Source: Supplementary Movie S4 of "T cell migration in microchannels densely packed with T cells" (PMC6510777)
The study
The authors fill ICAM-1-coated PDMS microchannels (4 µm high, 15 to 80 µm wide) with activated mouse DO11.10 T cells at high density, to mimic crowded lymphoid organs, and test how channel width and the tonicity of the medium affect the cells.

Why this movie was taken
It is one of a set comparing single cells in normal, hypotonic and hypertonic media. Here the channel is 60 µm wide and the medium is hypotonic (culture medium diluted 1:1 with water, 140 instead of 280 mOsmol, for 1.5 h before imaging). The supplement lists both S4 and S5 as hypotonic, probably a slip for S5. About 5% of the cells carry the cytoplasmic dye CellTrace Far Red (shown in grey); unlabelled neighbours are not visible. Single-panel widefield fluorescence, one frame every 5 s; the printed clock (mm:ss) runs from 00:00 to 03:00. Scale bar 10 µm.

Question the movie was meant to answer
What are the shape, area and movement of a T cell over time in a crowded channel under hypotonic medium?

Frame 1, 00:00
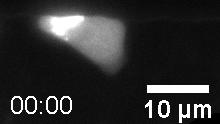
The system is an activated T cell squeezed into a crowd of other T cells in a shallow, ICAM-1-coated channel. Such cells normally crawl by polymerising actin at a broad front, gripping ICAM-1 through the integrin LFA-1, and contracting myosin at the rear, where a uropod trails behind the nucleus. Here neighbours compete for the same space, so a cell can advance only where they yield. Diluting the medium draws water in by osmosis. In other work, lymphocytes then release potassium, chloride and organic osmolytes to regain volume, so after 1.5 h this cell may be only partly swollen. The movie tests how that state affects its shape, area and movement.

The cell is already strongly deformed: a wedge about 14 µm long, one side flattened along what is probably the channel wall, seen as a faint line. Its other nearly straight sides suggest that unlabelled neighbours press against it, though one cannot see them. CellTrace is concentrated in the narrow end, probably an organelle-rich uropod or thicker cytoplasm, while the dimmer, broad part likely holds the nucleus and the front. That would predict movement broad end first, but a single frame cannot establish direction or swelling.

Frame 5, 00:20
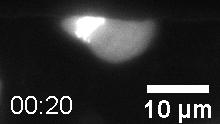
The T cell crawls broad end first along the wall, which supports the earlier reading that the narrow, CellTrace-rich end is its rear, probably the uropod. In 20 s the rear advances about 3.5 µm and the front nearly 5 µm, so halved osmolarity has not stopped its motility.

The two ends move out of step: the rear jumps forward in the first 5 s and briefly shortens the cell, then the front stretches ahead while the rear slows. A pulse of myosin contraction pushing cytoplasm forward could explain this, as could adhesion release at the rear.

The front also changes its path. Its wall-side corner rounds off and leaves the wall, then a new tip reaches back to it, while the lobe pointing into the channel withdraws. Actin is probably extending where neighbours yield, though passive squeezing by unseen cells could contribute. The straight sides become curved, so the crowd's constraint is quickly rearranged. Projected area shows no obvious swelling.

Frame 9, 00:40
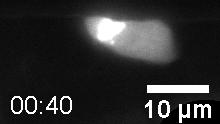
The T cell keeps its rear-to-front polarity but steers away from the wall by building a new front lobe. By 00:25 this lobe bulges from the leading, channel-facing corner, separated by a notch from the older bulge behind it. By 00:35 the notch has filled and the bulge has flattened, and by 00:40 the new lobe leads while the wall-side corner rounds off. Actin probably drives the lobe into space freed by neighbours, with cytoplasm following. The notch could be the imprint of an unseen cell or just a gap between two protrusions.

The rear again moves in a jump, about 2 µm between 00:25 and 00:30, shortening the cell before the front stretches again after 00:35. This second jump, about 25 s after the first, fits repeated rear contraction or release of LFA-1 grip, though two events do not establish a rhythm. Both ends gain roughly 3.5 µm overall. The CellTrace-rich mass travels with the rear, as expected of uropod contents, and projected area still shows no clear swelling.

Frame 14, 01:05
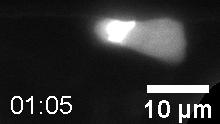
The T cell slows to less than half its earlier pace, probably because its path ahead is blocked. The front first sends out a pointed tip on its channel-facing side by 00:45, and the wall-side shoulder fills in by 00:50. It then hardly advances, and from 00:55 it spreads sideways instead, extending its channel-facing corner by about 1.5 µm to give a blunt fan. Unseen neighbours could stop the forward push while leaving room to the side, though weaker or redirected actin protrusion would look similar.

Meanwhile the rear creeps up in small steps, so both ends gain only 1.5–2 µm. No third large jump follows, which weakens the idea of a regular contraction rhythm. By 01:05 the channel-facing flank behind the front has drawn in and the rear has rounded, so the cell is again narrow-tailed; neighbours moving in or cortical contraction could do this. The CellTrace-rich mass stays in the rear, and projected area shows no sustained increase.

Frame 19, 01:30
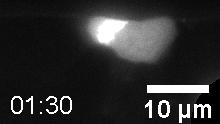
The T cell stops advancing and then moves backward as a whole without reversing its polarity. Until 01:15 it still gains roughly 1 µm and sends a front tip out along the wall. Its channel-facing corner already slides rearward along the flank, so the broadest part shifts from the front toward mid-cell. From 01:20 to 01:30 front and rear both lose about 2.5 µm, more than undoing the small gains, and the length hardly changes, so the cell is displaced rather than contracted.

A neighbour is probably involved. A faintly fluorescent patch, most likely a weakly glowing T cell, moves about 3 µm toward the wall between 01:05 and 01:20 and meets the channel-facing flank as the reversal begins. It could wedge the cell back along the wall, and unseen cells ahead could push too. Alternatively, the front may have lost its LFA-1 grip so that rearward actin flow slipped. The wall's undulations stay in place, so the stage did not drift.

The CellTrace-rich mass also shifts inside the rear: a dim tail behind it lengthens by 01:15, then shrinks as the mass moves back about 3 µm, slightly farther than the rear edge. Projected area shows no clear swelling.

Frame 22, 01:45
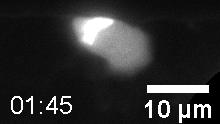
The T cell keeps being displaced backward, but the movement slows and turns into a pivot that swings its front off the wall and into the channel. The rear slides back about 2 µm, half of it in the first 5 s, and keeps creeping; the front loses nearly 4 µm. From 01:35 the body bulges nearly 2 µm farther into the channel, and by 01:45 the wall-side front corner has rounded and left the wall.

A faint speck ahead near the wall hardly moves between 01:35 and 01:45 while the front withdraws from it, so a push straight along the wall by everything ahead is unlikely. Unseen neighbours probably wedge into the widening gap while space opens on the channel side, though active steering by actin could contribute. A notch deepens behind the bulge, and at 01:35–01:40 a dark, rounded outline with a faint rim fits into it, probably a neighbour that moulds this flank.

The CellTrace-rich mass stays in the rear but flattens into a crescent against the dim body, probably pressed by the nucleus. The rear draws into a corner along the wall, but polarity has not clearly reversed. The cell shortens along the wall as it broadens across the channel, so shape is redistributed without obvious swelling.

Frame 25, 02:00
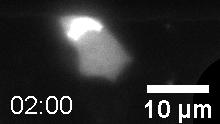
The T cell completes its pivot, keeping the CellTrace-rich end at the wall as its broad body swings into the channel. Its long axis now points more across the channel than along it, and the CellTrace-rich mass turns with it into a cap behind the dim body, so polarity has probably rotated rather than reversed. The rear still slides backward about 2 µm along the wall, at 0.5–0.9 µm per 5 s, so the displacement continues through the pivot.

The front loses about 3 µm along the channel, and the faint speck near the wall ahead now moves back by almost 4 µm, so material ahead closes up behind the retreating front. The body's trailing flank sweeps back roughly 4 µm and largely fills the notch, so the neighbour there yielded. The opposite flank straightens away from the wall, consistent with unseen cells entering that gap. From 01:50 the rounded front sharpens into two corners, and by 02:00 the one deeper in the channel extends a tip. Actin probably probes gaps between neighbours, whose pressure could make the edge between the corners concave. Projected area still shows no obvious swelling.

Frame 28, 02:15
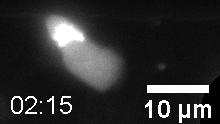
The T cell keeps sliding backward at about the same pace while stretching diagonally across the channel. The rear shifts about 2 µm and the CellTrace-rich mass nearly 3 µm, the mass speeding up slightly. The deep front tip advances about 1.5 µm into the channel, mostly by 02:10, then stalls. The cell gains about 1.5 µm in length, so it is not simply being carried.

The front fills the concave edge between its two corners by 02:05 and becomes a rounded lobe by 02:15. Meanwhile the trailing flank bulges outward, and a new waist forms on the opposite flank behind that lobe. Unseen neighbours probably yield on one side and press on the other, though cortical contraction could also make the waist. A second, brighter speck ahead drifts backward and toward the wall, and the fainter one near the wall also moves back more than 1 µm. Because the wall itself stays in place, both were probably carried by the crowd, which supports a shared backward flow around the cell.

The CellTrace-rich mass leaves the wall but stays behind the dim body, so polarity has not reversed. Elongation brings no clear swelling.

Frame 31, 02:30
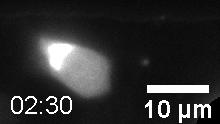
The T cell pulls its rear off the wall and compacts, while the backward drift slows to a stop. The rear and its CellTrace-rich mass move about 3.3 µm deeper into the channel, mostly after 02:20, while the deep front edge advances only about 1 µm, so the cell shortens by roughly 1–2 µm and its tail becomes less drawn out. Myosin contraction with release of rear LFA-1 grip could do this, as could a neighbour entering along the wall.

The front slides back about 2 µm, mostly by 02:20, and barely moves after 02:25. The nearby bright speck halts at the same time, which suggests a shared push from the crowd that has paused.

The waist deepens briefly at 02:20, then fills by 02:25 and rounds outward, probably as cytoplasm shifts forward or a neighbour yields. The CellTrace-rich mass is moulded into a wedge behind the broad body, so polarity persists as the axis turns partly back along the channel. Projected area shows no obvious swelling.

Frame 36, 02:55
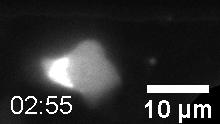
The T cell rebuilds its front with several competing protrusions, then starts moving forward again along the channel. By 02:35 its wall-side front corner sharpens, and by 02:45 it has become a lobe reaching toward the wall. Deep dim tips appear by 02:40, shrink by 02:50, then extend again at 02:55. Actin is probably probing several gaps. After 02:45 the notch between the wall-side lobe and the deep side fills, and a new leading tip advances nearly 2 µm.

The CellTrace-rich mass keeps shifting away from the wall, about 2.6 µm overall, and moves forward only in the last 5 s. The nearby speck also moves forward after 02:45, so a release or push from the crowd probably helps, though the new tips point to active crawling too. A wall-side notch persists between lobe and tail, perhaps an unseen neighbour's imprint.

The mass becomes a crescent cupping the dim body, probably moulded by the nucleus. Polarity persists, now aligned nearly along the channel, without clear swelling.

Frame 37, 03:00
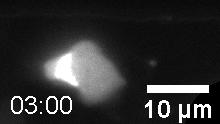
The T cell resumes crawling with its old polarity: in 5 s the CellTrace-rich mass and the leading tip each advance nearly 1 µm along the channel. The nearby speck barely shifts, and not forward, so active propulsion now looks likelier than a shared push from the crowd.

The extreme rear follows by only about 0.5 µm, leaving a longer dim tail behind the mass. Contraction probably drives the contents forward while LFA-1 or neighbours still slow the tail. The leading tip sharpens as the wall-side lobe slips back about 0.6 µm and the faint deep tips merge into a rounded lobe, consistent with one protrusion winning out. The notch between wall-side lobe and tail largely fills, so any neighbour there yielded.

Over 3 min, backward displacement more than cancelled the early advance of about 10 µm without reversing polarity, and the last 15 s of crawling brought the cell back almost to its starting point along the channel. This cell therefore stayed polarised, deformable and motile in hypotonic medium. Projected area changed by only a few percent throughout, so no swelling occurred during the movie, though earlier swelling cannot be judged from it.

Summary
This activated T cell is a deformable, polarised crawler whose path depends on its own motility and probably on its neighbours. Its CellTrace-rich end, probably the uropod region, trails a dim, broad body. From 00:00 to 01:15 it moved broad end first along the wall, roughly 10 µm in total. Its rear jumped while its front tried new lobes, as expected of actin protrusion with myosin contraction and release of LFA-1 grip; after 00:40 it slowed. From 01:20 to 02:30 the whole cell was displaced backward by about 12 µm, slightly more than it had gained, pivoting into the channel (01:35–02:00), stretching diagonally (02:15) and pulling its rear off the wall (02:20–02:30). The wall's undulations stay in place, so this is not stage drift. A faint neighbour reached its flank as the reversal began, and specks ahead later drifted back too. Crowd pressure is the likeliest cause, though slipping adhesions remain possible. From 02:35 competing protrusions formed, and by 03:00 the cell was advancing again with its original polarity. It ended little displaced along the channel but about 6 µm deeper into it.

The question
The movie answers this for one cell. Shape: a wedge at 00:00, a narrow-tailed fan at 01:05, a broad lobed body at 01:45, a compact oval with a short tail at 02:30 and a multi-cornered body at 03:00. Area: about 78 µm² at the half-maximum outline, staying between 74 and 80 µm² without a trend; trimming the glare around the CellTrace-rich end gives about 70 µm². Movement: a 28 µm path in 3 min (about 9 µm/min) but only 6 µm net, forward until 01:15, backward until about 02:30, nearly stalled until 02:45, then forward. In the companion control movie (S3) one cell averages a similar area (about 78 µm², but varying from 67 to 90), is more elongated, and covers 45 µm with 37 µm net. The cell in S5, probably hypertonic, has about 56 µm² and an 18 µm path. One cell per medium cannot show that tonicity caused these differences, and swelling before imaging would be missed.

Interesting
1. The cell moved backward about 12 µm without reversing polarity (01:20–02:30); the control cell, when it stalled, slid back only about 1 µm. Crowd forces may override crawling without resetting internal polarity. Confidence is high for the displacement, moderate for its cause. Labelling all neighbours in a second colour and correlating velocities would test it.

2. The CellTrace-rich mass has a sharp edge against the dim body and becomes a crescent (01:45, 03:00). The nucleus may fill the channel height and mould the cytoplasm behind it; other T cells gather endo-lysosomes at the uropod (PMC13503823), which could concentrate the dye. The control cell carries the same bright mass behind its broad body, so the arrangement is not special to hypotonic medium. Confidence is moderate, because varying cell thickness could also contribute. A nuclear dye and confocal sections would decide.

3. The rear jumped early (by 00:05 and 00:25–00:30) while the front moved out of step, suggesting episodic contraction or adhesion release. Confidence is low, since no regular rhythm followed. Faster imaging of myosin and LFA-1 reporters, with myosin inhibition and channels lacking ICAM-1, could separate these.

